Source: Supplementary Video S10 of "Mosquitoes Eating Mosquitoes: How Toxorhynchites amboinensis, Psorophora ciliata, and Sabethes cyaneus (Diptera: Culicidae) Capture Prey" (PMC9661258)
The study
The authors use high-speed filming through a microscope or macro lens to compare how the larvae of three predatory mosquito species strike at other mosquito larvae, and which body parts they use.

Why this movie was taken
It is one of two supplementary films of Psorophora ciliata, an obligate predator. The printed label says a fourth-instar (L4) Psorophora strikes at an L4 Aedes. The larvae came from Florida irrigation ditches. The predator was placed in water in a well slide; a live Aedes aegypti larva, held by its anal papillae with jeweler's forceps, was put in front of it. Single colour view, no fluorescent markers: predator at left, prey and forceps at right. Filmed on 16 mm colour negative film through a stereomicroscope at 340 frames per second, 0.75× magnification, with playback slowed to 50%. No clock or scale bar is printed; many file frames are duplicates, so real time per file frame is unsure.

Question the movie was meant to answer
Which parts of the predator's head and body move during a strike, how, and when relative to contact with the prey?

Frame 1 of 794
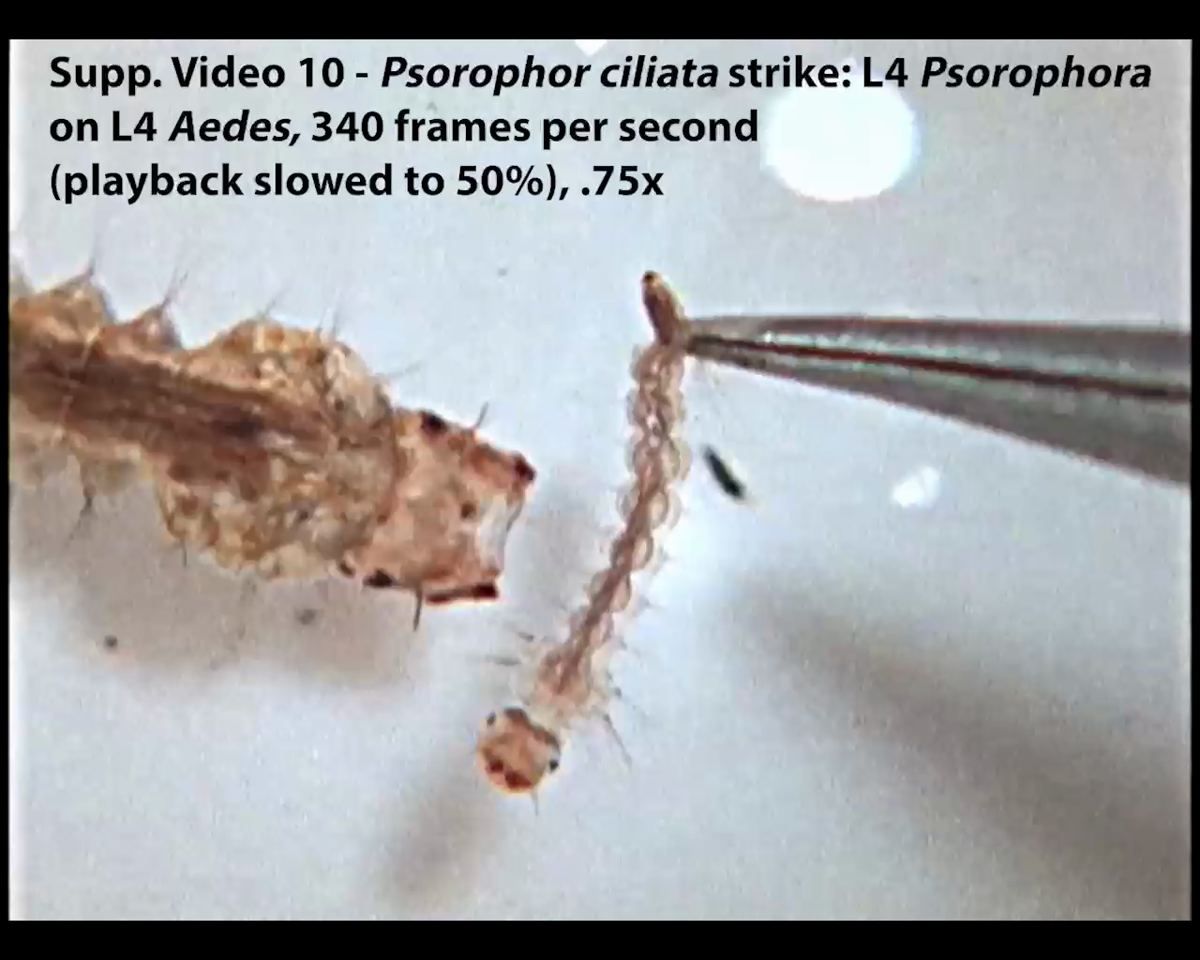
A fourth-instar *Psorophora* larva faces an *Aedes* larva held within striking range, and the strike has not begun. The predator's broad, square-fronted head is carried by a flexible membranous neck. Its mouthparts include hardened mandibles and maxillae, plus paired lateral palatal brushes, which in filter-feeding mosquito larvae drive feeding currents but in obligate predators are stout, grasping filaments. Other work indicates that these predators contract the abdomen to pressurize the hemolymph, then release that pressure to drive the head forward while the brushes fan open and the jaws close on the prey. The movie tests which of these parts move, and in what order around contact.

Here the head sits close against the swollen, lobed thorax with little neck exposed, so the neck has room to extend. No brush fan or gaping mandibles can be made out beyond the front of the head, and a clear gap separates it from the prey's abdomen. The dark band running down the thoracic midline is probably gut contents. Whether the body is already pressurized cannot be judged from one still.

The slender *Aedes* hangs extended from the forceps, its siphon beside the tips and its head free, intact and not visibly coiling away, offering its flank as the nearest target.

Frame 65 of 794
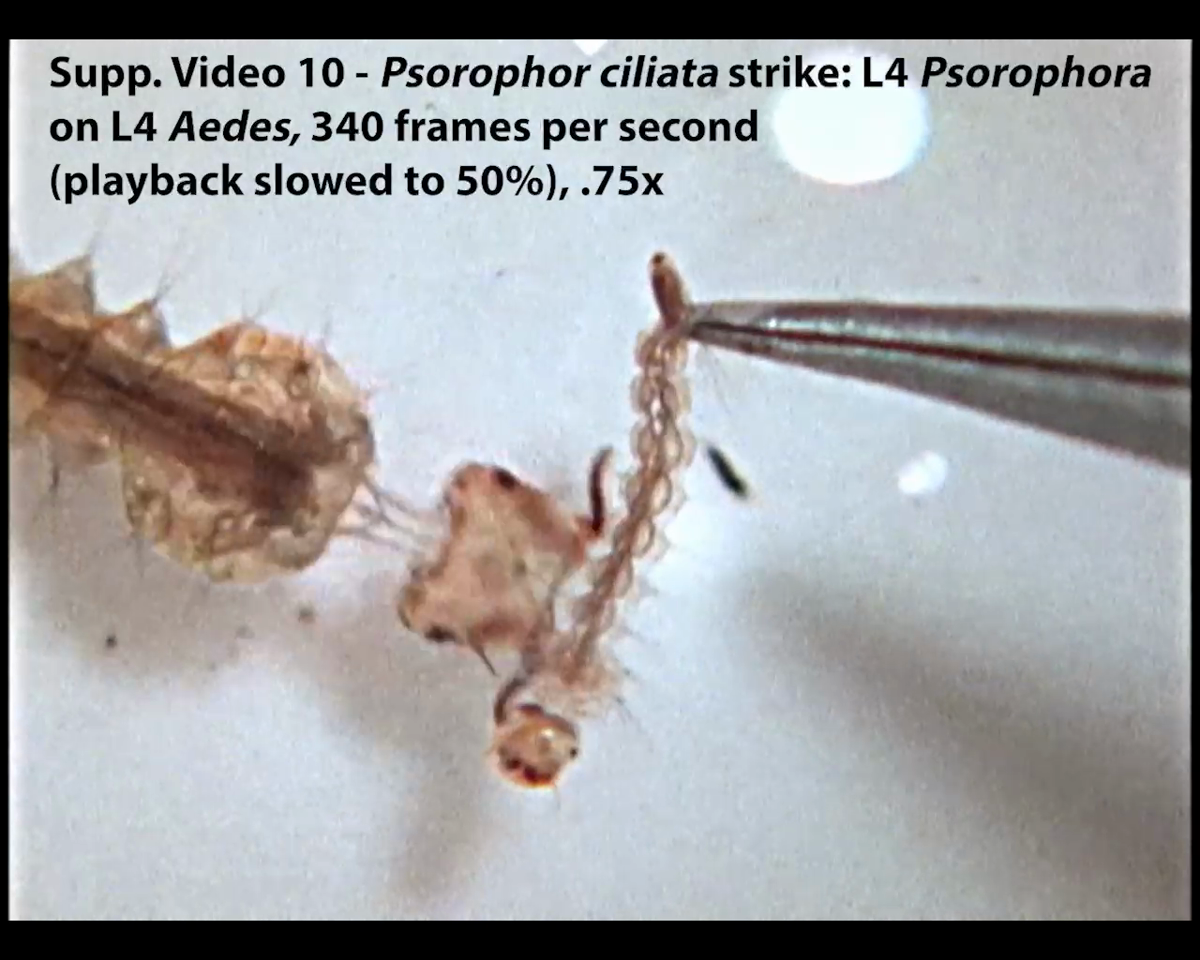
The *Psorophora* cocks its mouthparts and then fires its head at the prey, so appendage movement precedes the lunge. While the head is still seated against the thorax, the dark, stiff bars folded along its front corners lift away from its sides; they are probably the bundled lateral palatal brushes. Only one distinct image shows this cocked posture, so no hold can be claimed. In the next, the head is already leaving the thorax and the bars are blurred by their outward swing, so brushes and head move together. One image later the head has reached the prey, with the bars splayed and curved to either side of its thorax and front abdomen. If each distinct image is one exposure at 340 per second, the launch takes about 6 ms. The head's leading edge overlaps the prey's flank, but actual grip is not resolved, and individual mandibles are not clear.

The neck has stretched enormously: only thin strands, perhaps tracheae, muscles or gut, span its nearly transparent membrane. Meanwhile the thorax rounds up and shifts back, probably recoiling from the launch. Such rapid neck extension fits a hemolymph-pressure drive, although the abdomen is largely out of view, so its contraction is not shown. The *Aedes* shows no clear escape response.

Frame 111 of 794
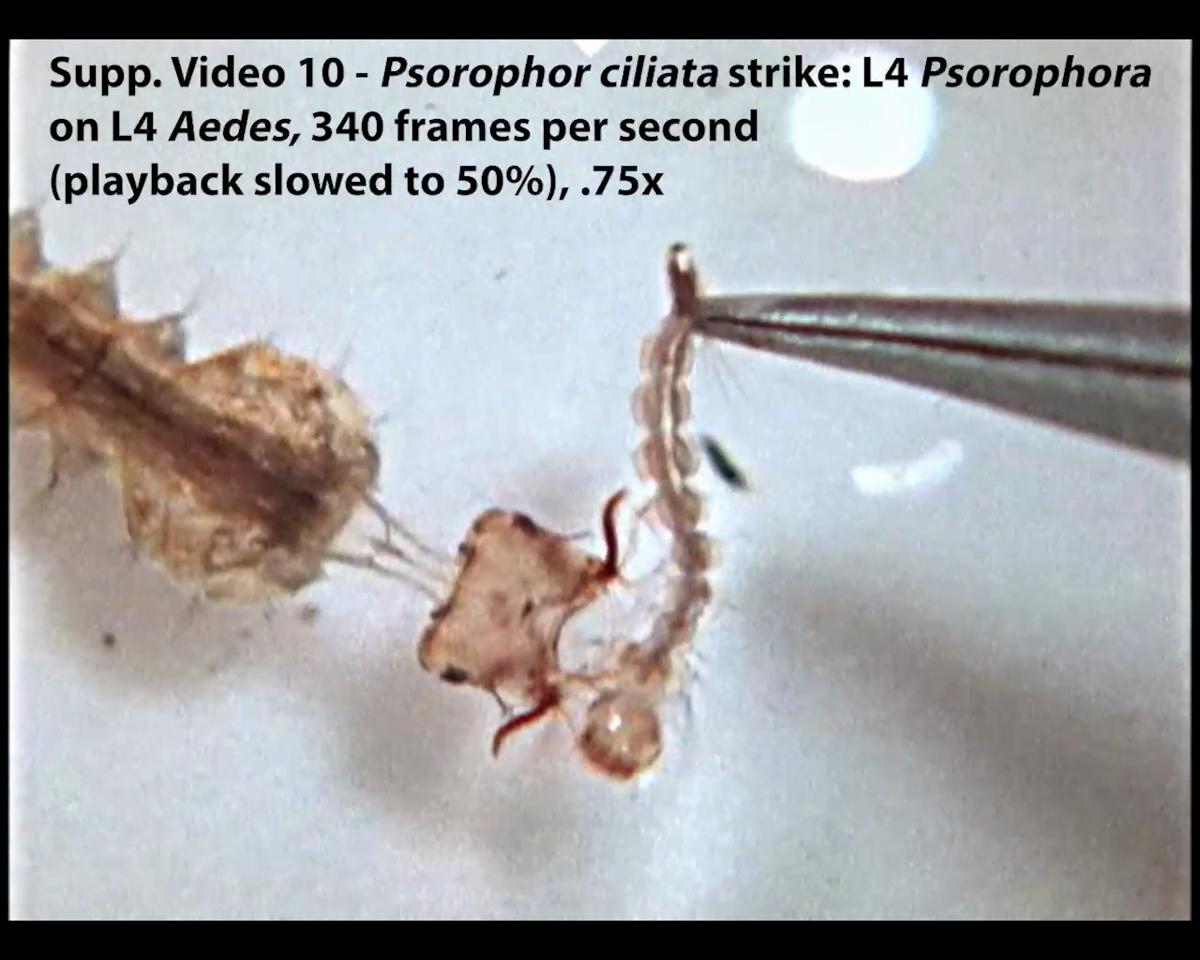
The *Psorophora* drives its head on to full extension, and its first contact pushes or startles the *Aedes* away without closing a visible grip. About a third of the head's total advance comes in this interval, in two shrinking steps, before it nearly stops. The thorax swings the same way and supplies roughly half of that late travel; the neck supplies the rest and then stays stretched, probably held by sustained hemolymph pressure. Some strands crossing it now look forked, which favours tracheae for those.

The prey's front half swings away while the head is still advancing: its thorax and front abdomen bow outward, blurred by their speed, and its head rolls and slips clear of the brush that had overlapped it. That timing favours a push by the predator or by water ahead of it, although the prey's own flexion could contribute.

The predator's concave front margin is now exposed between its two jutting corners, each bearing a splayed brush with its tip turned away from the prey. The brushes therefore remain open after contact. Thin, pale material spans from one corner to the prey's thorax, perhaps brush filaments or prey setae, so a partial hold is possible. Jaw closure is not visible.

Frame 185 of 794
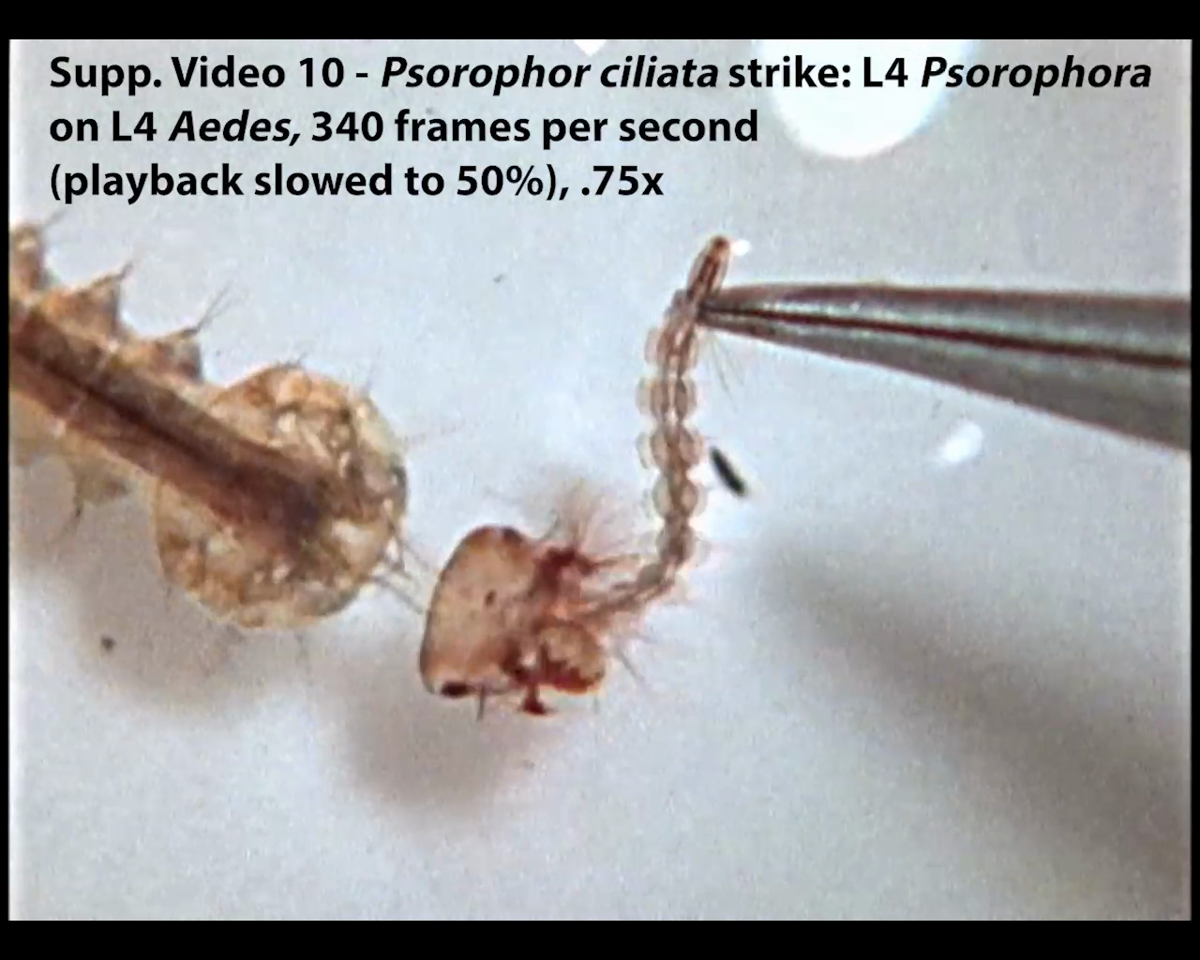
The *Psorophora* converts contact into capture, drawing the *Aedes* head and thorax into the concavity between its two brushes. The brush nearer the prey's head already broadens at its base and swings in the same step in which that head starts back toward the mouth, then splits into thin strands. The other brush keeps its bundled shape longer, loosening and fanning over the prey only once the prey's head is almost at the mouth. The brushes therefore work in sequence, and the first could help start the pull. Hidden filaments, mandibles or maxillae may also pull, although glare hides this region as the prey enters; prey flexion or inflowing water could contribute. The brushes then seem to help enclose the prey rather than deliver the first blow.

The prey's body now kinks sharply behind its thorax, held between mouthparts and forceps, so the earlier outward swing was not an escape, and the suspected partial hold gains support. Meanwhile the neck begins to shorten, mainly as the rounded thorax moves up toward the head, probably as hemolymph pressure falls or neck muscles retract it. Jaw closure remains unresolved.

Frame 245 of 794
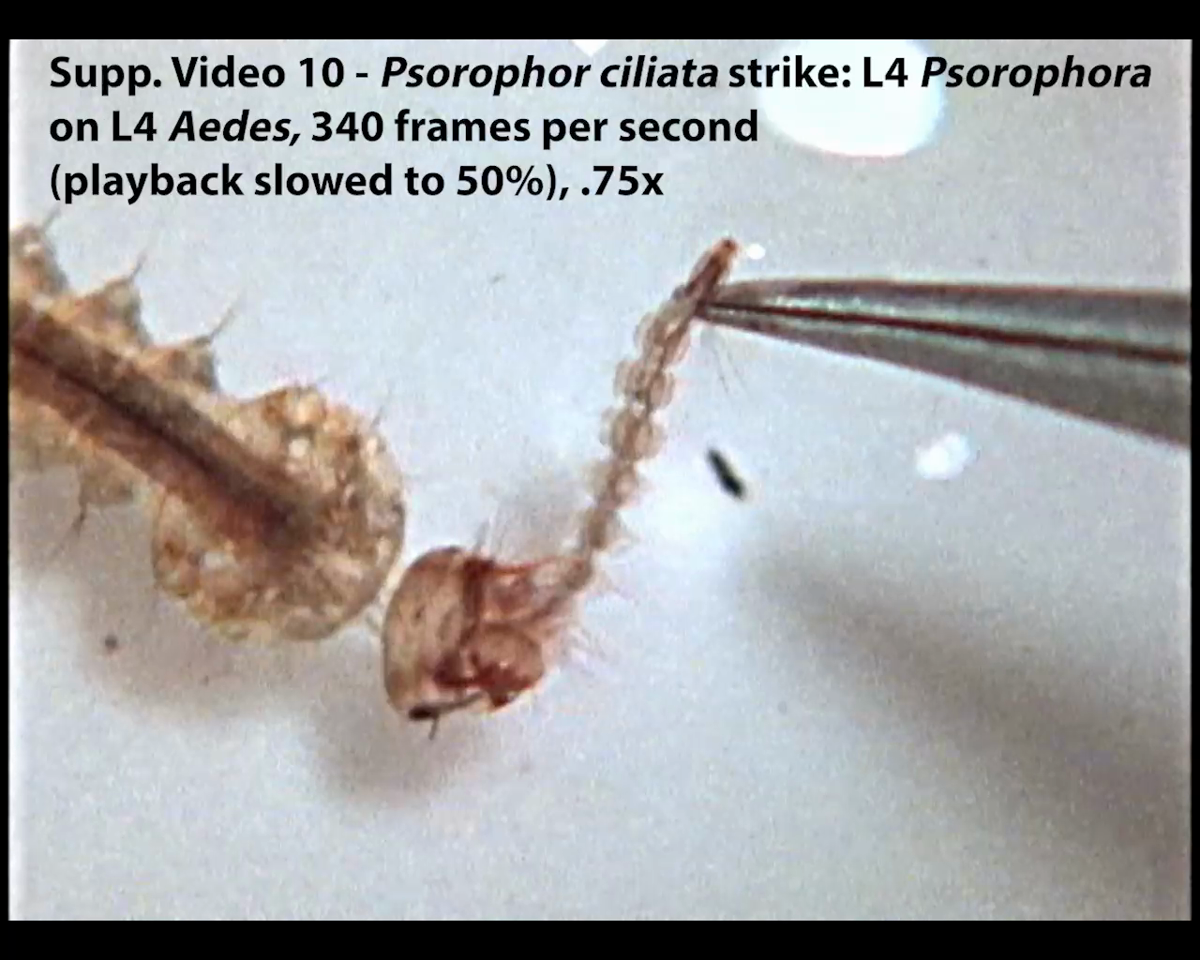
The *Psorophora* now hauls its catch in, drawing its head back toward the thorax while keeping hold of the *Aedes*. Most of the neck's length has gone, leaving only a narrow gap. Retractor muscles probably pull the head back as hemolymph pressure falls, though neither can be seen directly. Earlier the thorax did most of the closing; now the head does, at a steady to slightly quickening pace, while the rounded thorax swings sideways by a smaller amount.

The head also tips back and rolls as it is pulled: the dark spot on its capsule nears the neck, more of the mouth region faces into view, and the dark lateral patch nearer the prey's abdomen, probably an eye, slips almost out of sight. Neck muscles or torque from the tethered prey could do this.

The prey's abdomen moves with the head, and its sharp kink opens into an almost straight line between mouthparts and forceps. This tautening is strong evidence of a firm grip, although the prey's own muscles could contribute.

The brush nearer the prey's abdomen loses its outward tuft as its filaments fold in over the prey, probably helping to hold it. A dark band appears across the front of the head from that brush's base, but the tipping could have exposed it. The prey's rounded head stays beside the mouth with a toothed dark rim along one edge, which could be predator jaws, brush filaments or the prey's own mouthparts, so jaw closure cannot be claimed.

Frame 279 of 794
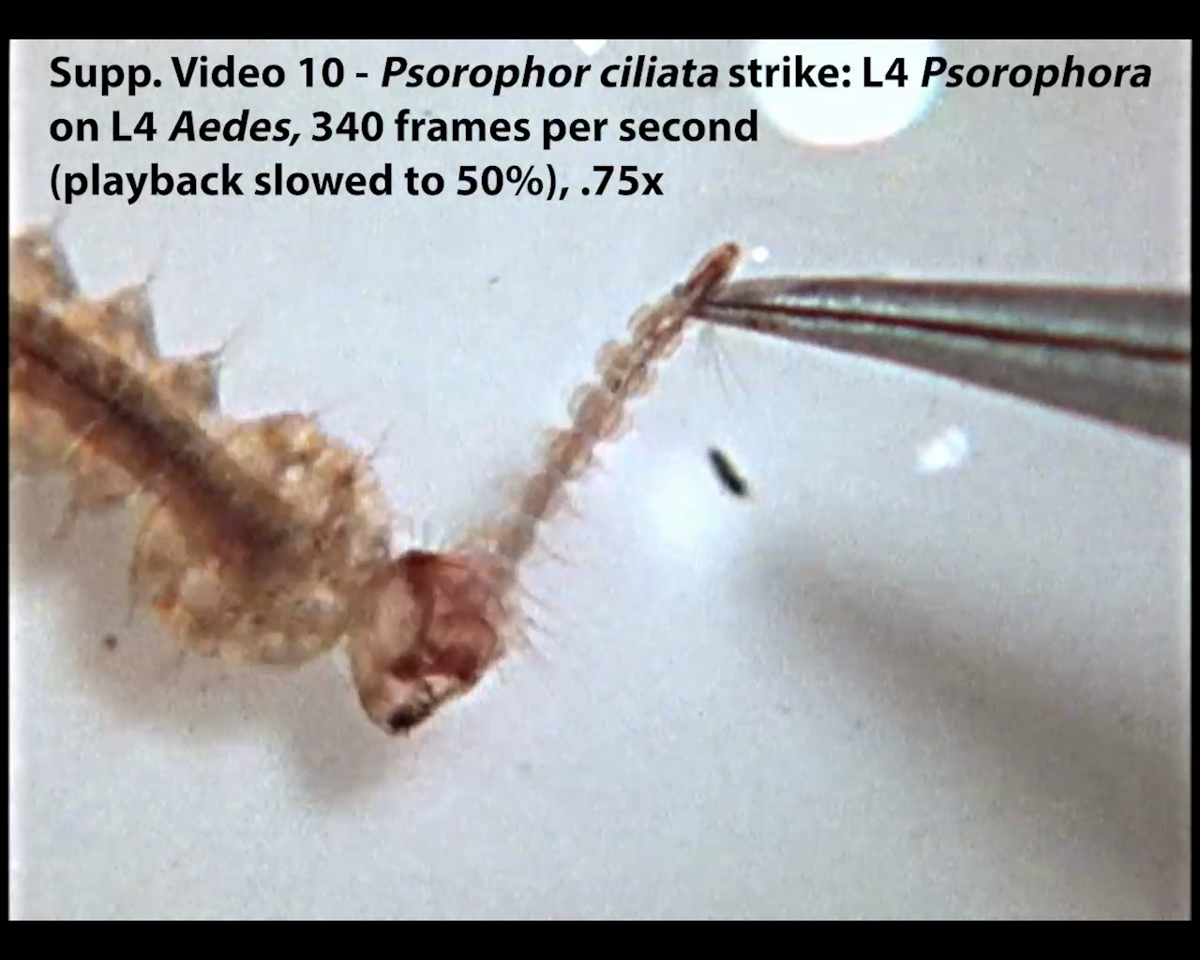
The *Psorophora* finishes reseating its head with the catch still held. The head closes the last of the neck gap and its backward motion fades. The thorax backs off by a smaller distance and swings sideways, so the trunk now adds to the pull, probably through trunk muscles; the abdomen is too far out of view to show its part. Duplicated file frames make any finer rhythm unreliable.

The thorax remains smoothly rounded even though the head is back in place. Its shape therefore does not simply follow neck length. Internal pressure may still be raised, or hemolymph returning from the collapsing neck may be keeping it full, although body tilt also affects the outline.

The head keeps tipping and rolling as it settles: the capsule spot reaches the rear of the visible surface, the eye farther from the prey's abdomen turns further into view with the side of the head around it, and the opposite eye is hidden. The *Aedes* abdomen is now nearly straight between forceps and mouthparts, and its visible length has increased slightly. It is being stretched or drawn out of its last bend, which strengthens the case for a firm grip. Its head stays enclosed. Mandible movements remain hidden, so biting cannot be claimed.

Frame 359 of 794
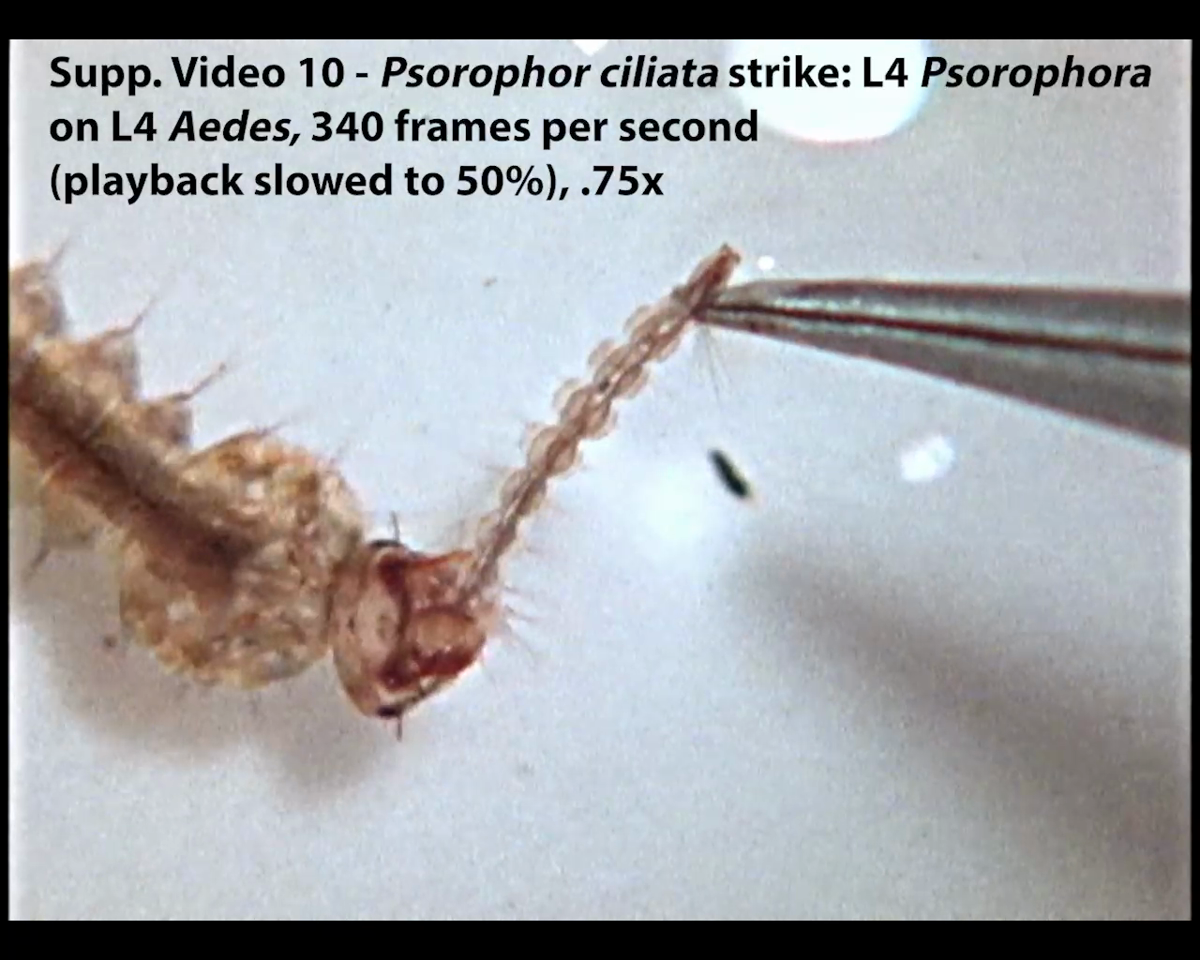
The *Psorophora* has moved from capture to restraint. It keeps its head seated against the thorax and backs off slowly while rolling its head about the long axis, undoing part of the roll it made during retraction. The roll builds gradually: the eye on the side nearer the prey's abdomen comes back into view beside its antenna, which was already showing. On the opposite side the antenna re-emerges and lengthens while that eye turns back toward the edge. The thorax shows no comparable roll, so neck muscles probably turn the head, perhaps to reposition the prey, although tension from the tethered *Aedes* could also twist it. The thorax stays smoothly rounded with the neck fully retracted.

The *Aedes* abdomen stays straight and comes into sharper focus, suggesting that its hold or tilt has changed. Its head remains framed by dark, hardened structures, with setae projecting past them. The grip therefore holds under continued traction, but no separate mandible stroke can be seen.

